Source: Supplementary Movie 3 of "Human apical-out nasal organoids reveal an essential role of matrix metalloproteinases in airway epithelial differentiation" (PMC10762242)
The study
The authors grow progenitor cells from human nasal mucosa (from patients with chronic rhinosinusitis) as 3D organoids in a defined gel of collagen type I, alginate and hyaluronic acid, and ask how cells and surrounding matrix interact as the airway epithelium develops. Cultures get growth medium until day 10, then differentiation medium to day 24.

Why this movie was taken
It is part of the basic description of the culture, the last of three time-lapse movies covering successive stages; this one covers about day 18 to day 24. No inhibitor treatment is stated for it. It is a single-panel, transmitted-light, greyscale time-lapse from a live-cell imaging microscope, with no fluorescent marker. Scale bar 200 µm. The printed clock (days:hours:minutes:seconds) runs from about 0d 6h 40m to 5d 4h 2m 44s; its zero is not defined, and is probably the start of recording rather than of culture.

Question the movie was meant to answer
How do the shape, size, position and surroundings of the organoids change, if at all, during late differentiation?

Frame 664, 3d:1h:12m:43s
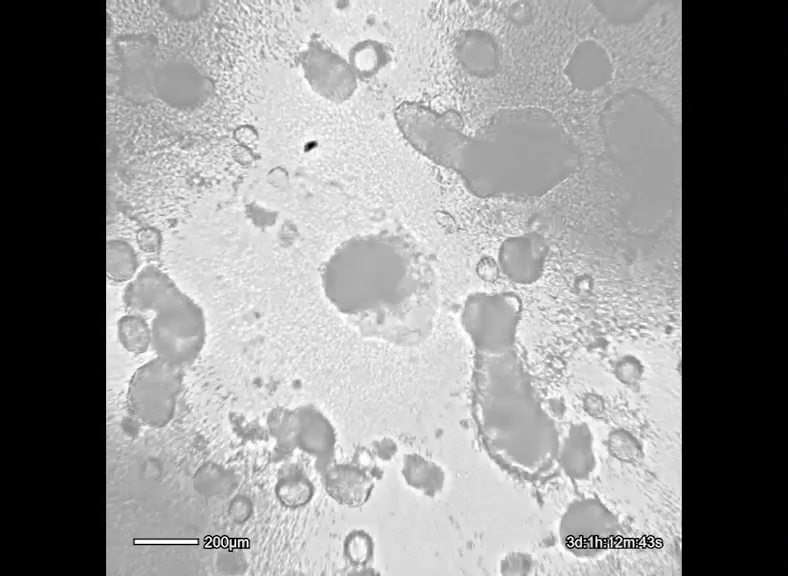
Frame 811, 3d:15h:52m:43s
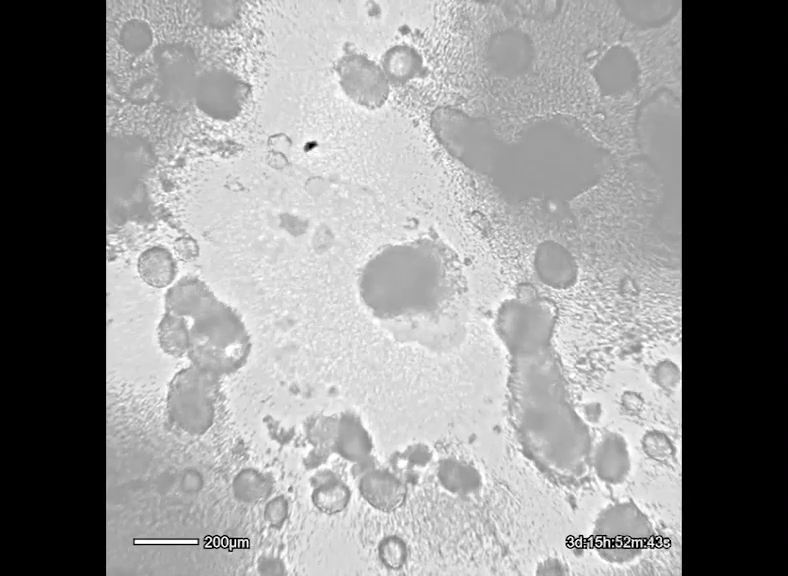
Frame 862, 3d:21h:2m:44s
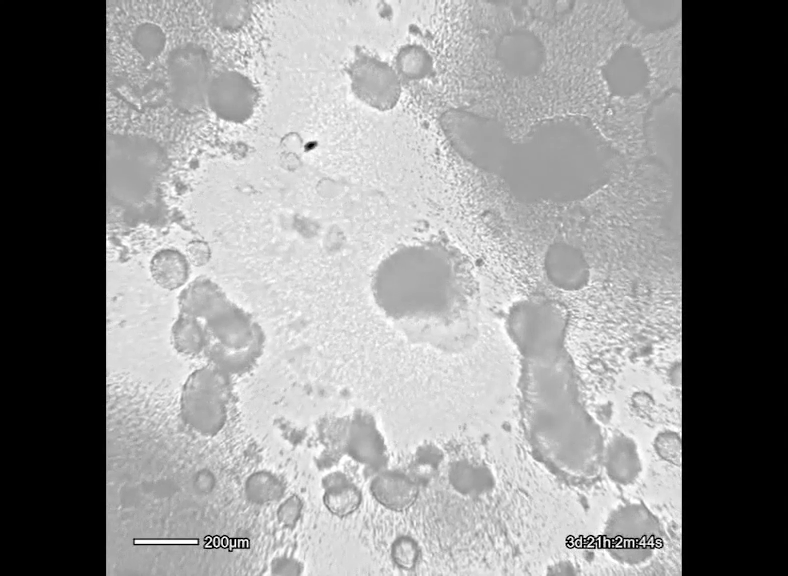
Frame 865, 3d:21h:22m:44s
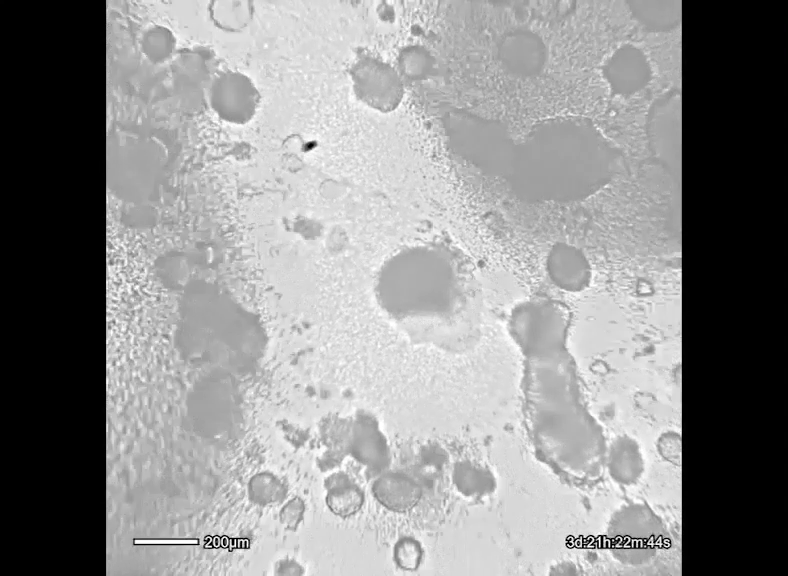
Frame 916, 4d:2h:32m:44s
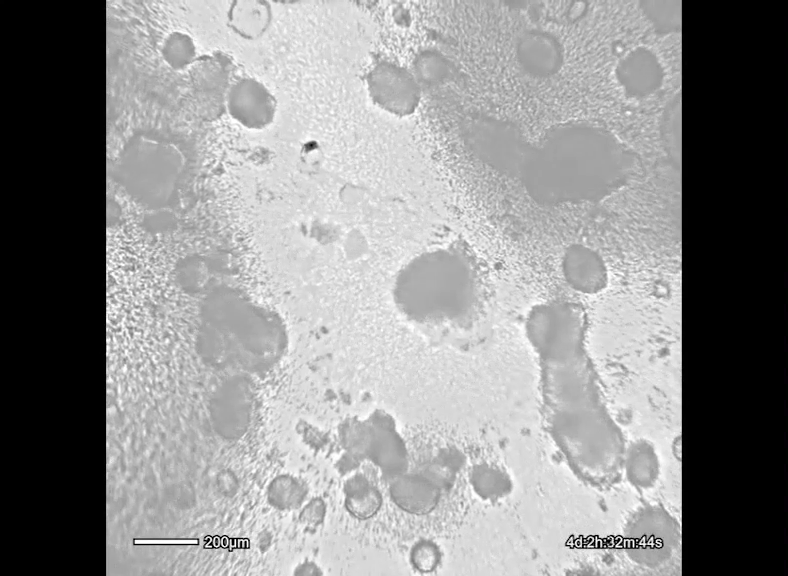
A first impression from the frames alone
A small cyst travels alone across the collective drift, passes beneath a large organoid and probably fuses with another cyst. Seen: a bright-centred body leaves the oval and reaches the flank of the irregular organoid by about 3d 16h. A cyst of similar size appears at that organoid's waist by about 4d 8h, crosses about 200 µm to a round cyst, and shares its outline by 5d 4h. Neighbours and matrix specks meanwhile move the other way or sideways to it. Inference: the two sightings may be one cyst, making a directed trip of about two days. Matrix drift cannot carry one cyst against its neighbours unless it sits in a softer or fluid-filled layer. Whole-cyst migration, a pulled tether (a short strand points back to the waist) or propulsion by outward-facing cilia are possible. The background treats organoids as embedded, so a mobile one that ends in fusion is unexpected.

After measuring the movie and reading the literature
Small nasal organoid travels alone past larger ones
In one movie, a small ball of human nasal epithelium moves about 0.6 mm in 40 hours across the path of its neighbours, apparently crosses a much larger organoid and docks on another; what drives it, and whether it truly fuses, were not shown.

By late differentiation these organoids sit in a gel that they are digesting. In Movie 3 the field slides sideways together, and one small bright-centred cyst does something else. The count is one cyst, one movie and one docking.

After subtracting gel drift measured from about sixty patches per step, four of four tracked neighbours move only 8-26 µm over 18-21 hours. The cyst moves 614 µm net along a 656 µm path in 40 hours, about 15 µm/h, then slows on contact. The first reader's 'neighbours move the other way' is inexact: the cyst crosses a shared drift.

One cyst or two? The spot fades inside the large organoid's outline at frames 831-857 and is lost until the refocus at 919. A pale patch then slides to the waist and emerges as a ring. The gap speed fits both legs; I put one identity at about 85%. Over or under cannot be told.

Does it fuse? It docks, keeps a neck for hours, then the outlines merge as the pair leaves the field. The area test failed. Earlier, a ring cyst overlapped an oval as if fusing and a similar body left the other side. Fusion is about even.

What moves it? Untested, and the one test I could run went against simple pulling: gel patches 35-65 px away stay within half a pixel while the cyst moves 16-30, though only at the imaged depth. Two other out-of-focus bodies, one in Movie 3 and one in Movie 2, also move against their neighbours, so solo movement is not unique and carriage at another depth gains weight. This corrects my first draft, which reported none in Movie 2. Self-driven slow movement still fits best, at about 50%: the speed is inside the 10-20 µm/h reported for chicken gut organoids in Matrigel. Freed ciliated airway spheroids go at 5-50 µm per second, so cilia would have to be held back strongly by gel.

The paper already says organoids move and merge, and told reviewers that degradation and cilia explain it. Figs 1, 4, 7, 8 and Supplementary Figs 1-4, 6 and 7 show stills, not tracks. What is left as new is one measured track and a crossing before docking. A z-stack with beads and a membrane label, and blocking cilia or ROCK, would decide depth, cause and fusion.

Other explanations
1. Passive carriage in a thin fluid or soft layer, or buoyancy (about 20%, raised). For: the cyst crosses two outlines, so it is probably at another depth; no gel pulling; other out-of-focus solo bodies. Against: straight slow course, stop at one cyst. A field-wide layer at the imaged depth is excluded, a local one is not.
2. Outward cilia (about 20%). For: the authors' own explanation for Movies 2 and 3; would not need to pull gel. Against: ciliated spheroids freed in liquid go 5-50 µm/s (PMC10811512), over a thousand times faster; gel resistance could close the gap.
3. Pulling by a strand or gel recoil (about 10%). For: short strand at 1025-1035. Against: it trails behind, and gel beside the path does not move with the cyst.
Separate identity question: two cysts, or one shed at the large organoid's waist (about 15%). Against: matching speed and heading, and the pale patch sliding to the waist.
Separate end question: overlap in projection rather than fusion, about even; overlap with the oval earlier was followed by a body leaving.
Splice, stage or focus artefact: rejected; refocus at 865 and 919 does not create the motion.

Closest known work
Nearest opened: PMC6514079 (passages): chicken gut organoids in Matrigel, about one in ten moves at 10-20 µm/h, they collide and fuse; ROCK inhibition prevents fusion. Same: speed, collision. Different: species, tissue, gel, cilia.
PMC10762242 (source; passages): movement and merging of these organoids stated in general.
PMC10811512 (opened, passages): human airway spheroids driven by cilia in liquid, 5-50 µm/s; far faster, not in gel.
PMC8097322 and PMC12467051 (search openings only): assembled airway organoids or ciliated spheroids.
Left as new: one drift-corrected track and speed for a human nasal organoid in this gel, and its crossing of another organoid before docking.

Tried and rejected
Drift, splice, duplicate and refocus explanations: rejected. Seeing the spot inside the large organoid at 861-917: not resolved. Fusion by outline area: union about 1900-2100 px to frame 1139, then segmentation fails at the image edge; no verdict. Gel-pulling test: no pull found; only at the imaged depth. First Movie 2 survey was too coarse and missed the moving disc, so my earlier 'no solo traveller' statement is withdrawn. Other large Movie 2 residuals were not individually checked, one window had only 4 usable patches, and fixed dust or edge tracks contaminate the lists. A target track seeded at 701 was off-centre and not used. Speeds before 665 not quoted as the cyst's because of ambiguous identity.

